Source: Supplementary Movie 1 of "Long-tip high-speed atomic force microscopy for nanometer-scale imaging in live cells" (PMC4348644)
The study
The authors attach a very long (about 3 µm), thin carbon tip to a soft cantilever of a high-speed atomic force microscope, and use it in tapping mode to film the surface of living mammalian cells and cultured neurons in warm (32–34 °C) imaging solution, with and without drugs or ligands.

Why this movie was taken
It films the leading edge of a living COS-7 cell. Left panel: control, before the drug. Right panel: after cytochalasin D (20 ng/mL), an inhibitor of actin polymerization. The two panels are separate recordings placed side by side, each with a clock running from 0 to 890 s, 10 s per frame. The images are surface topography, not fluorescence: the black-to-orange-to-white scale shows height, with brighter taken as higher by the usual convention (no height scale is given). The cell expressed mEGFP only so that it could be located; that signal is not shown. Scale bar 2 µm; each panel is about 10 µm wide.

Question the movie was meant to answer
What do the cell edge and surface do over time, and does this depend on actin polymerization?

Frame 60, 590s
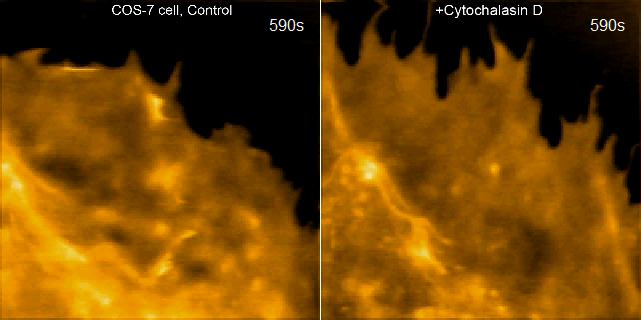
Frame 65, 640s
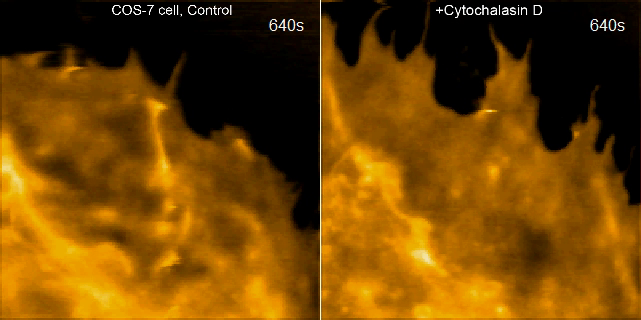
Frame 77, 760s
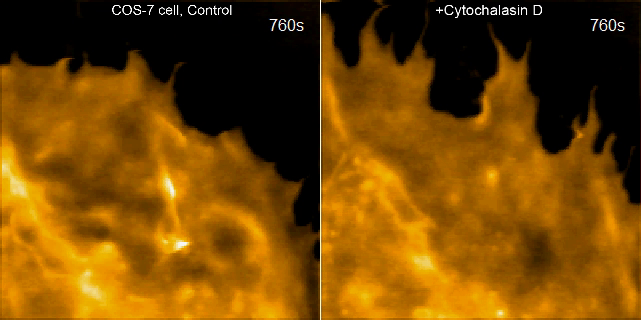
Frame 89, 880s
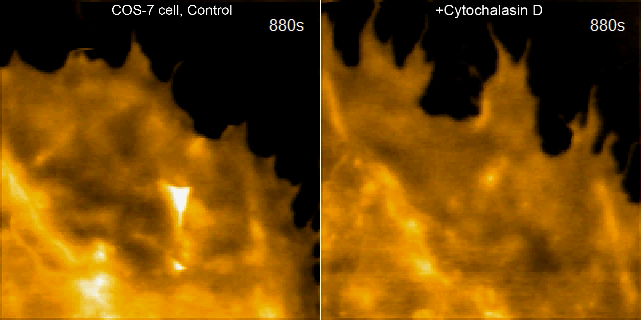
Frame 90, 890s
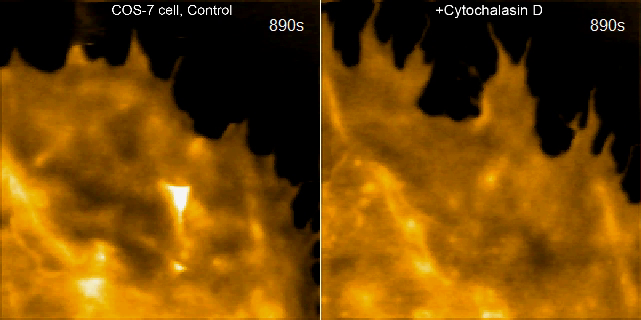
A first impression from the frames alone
Folds converging from opposite directions build a tall flap that then shifts outward, against the expected inward flow. An inward-extending fold meets a deeper stub that moves outward at about 740–760 s. They merge by about 820 s, and the crest then shifts outward by roughly 1 µm by 880 s while a small inner point creeps inward. Retrograde flow alone does not predict this. A local convergence zone, assembly along the crest, or a slack membrane flap tipping over its base could explain it. The flat, scan-aligned top means the visible crest may be partly set by the tip.

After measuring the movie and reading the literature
One surface fold moves outward past inward-moving ones
On the top of one living cell, a tall fold moved towards the cell edge while most folds moved inward, and one slid past it; the source paper already marks similar moving folds, and the probe may help shape the flat-topped flap that formed.

What cannot be tested comes first: there is no trace/retrace, error signal, rotated scan or actin image, and my attempt to recover the scan direction failed. The cause of the motion is therefore inferred.

What is seen is one event in one COS-7 cell. Three folds share a line behind the concave flank. The upper fold creeps inward at about 4-6 nm/s, a middle fragment moves inward at about 7 nm/s, and a deeper stub moves outward at about 6 nm/s. The stub was moving outward well before 740 s. The middle fragment and stub meet at 750-770 s and cross in the kymograph; the fragment continues as the reader's 'small inner point'. They touch for one frame, so an identity swap is possible. Only the upper fold and the stub join, at about 810 s.

The joined body becomes a saturated, flat-topped inverted triangle, beyond the 200 nm colour bar. Its centroid moves about 1 µm outward from 790 to 880 s, but much of that is a threshold jump at joining; afterwards the centroid moves 0.58 µm and the top 0.31 µm. The lamella beside it keeps creeping inward, so drift and bulk outward flow fail.

Outward travel is a minority behaviour: 3 of 36 tracks in control, 1 of 32 under cytochalasin D, 5 of 20 after washout, 1 of 46 and 0 of 60 in HeLa panels. Control and drug do not differ on these counts, so I do not claim drug dependence. Washout shows it best: one rod travels 3.2 µm at about 11 nm/s, but that is the same cell area.

The best reading is a dorsal ridge whose free end grows or leans outward while bases ride inward. A convergence zone is not needed. The flap's outline is doubtful: the top lies along a scan line and is two to three times sharper than the bottom, and the tip is tilted. One rod's oblique path, and stable live ruffle orientation in another probe study (PMC7961864), argue against a pure scan effect.

The source paper's Fig. 2f already marks two outward-stepping washout protrusions, without speed or comment; the passing and the late flap are not shown. Ruffles that lengthen, fold over or collide are known (PMC8042924; PMC8355319). This is a modest new case of a known kind.

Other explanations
1. Tip-set appearance: a tall soft flap tilted or swept by the tip, the flat top being the line where it is caught. About 0.3 as main cause of the post-joining shift, about 0.7 as a contributor to outline. For: horizontal sharp top, widening, saturation; flat caps on washout rods and broad tops on HeLa flaps; the tip is visibly tilted and widens away from its apex (Fig. 1a). Against: rod B travels obliquely; the stub moves outward well before the flap is wide; in live osteoblasts ruffle orientation was stable between forward and backward scans (PMC7961864), though with a non-contact probe. Gradient asymmetry did not discriminate: top steeper in 74% of control objects, 79% under cytochalasin D and 73% in washout, but 37% and 19% in insulin movies, confounded by edge direction.

2. Local convergence zone in the flow: about 0.05. For: opposed vectors at f67-78. Against: the middle fragment does not stop; lamella beside it shows no convergence.

3. Propagating actin front: about 0.07. Fronts expand, reverse and fuse (PMC5481797). Against: rods and stubs, no rings, and passing.

4. Drift, splice, bulk outward flow: under 0.03; neighbours move the opposite way.

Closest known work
PMC4348644 (source, opened): nearest. Same recordings; pictures moving protrusions, including outward-stepping washout rods. Left as new: speeds, the passing, and the late control flap.
PMC7961864 (opened, passages): ion-conductance images of thin, flexible, fin-like osteoblast ruffles, several hundred nm high; orientation stable on scan reversal in live cells; cites microvilli moving up to 100 nm/s on A431 cells. At 68 min per image it could not follow folds.
PMC8355319 (opened, passages): ruffles extend and collide with the sides of neighbours; about 88% of quantified macropinosomes in macrophages form this way. Same meeting of ruffles; here no closure is seen.
PMC8042924 (opened, passages): Rac1-driven ruffles lengthen, fold over, unfurl with rotation; no passing in what I read.
PMC5481797 (opened, passages): ring fronts expand, reverse, fuse.
PMC5054848 (abstract only): microvilli on live cells are hard to image by AFM because soft.

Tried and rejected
Whole-frame registration returned zero drift, probably locked to fixed panel borders; not used. Slow-scan direction by disturbance correlation: mixed signs, inconclusive. Gradient asymmetry: not discriminating. Claim that cytochalasin D removes outward travel: withdrawn as my own finding; two kymograph bands showed none but full-panel tracking found 1 of 32. A full 1 µm shift after joining: rejected. Merger of all folds at a convergence zone: rejected. My earlier suggestion that PMC7961864 reports flapping of live ruffles on scan reversal: corrected, it reports stable orientation live and no flapping when fixed. My earlier statement that the paper does not show outward direction: corrected by enlarged Fig. 2f. Eight literature searches returned no direct description of folds passing each other; weak evidence of absence.

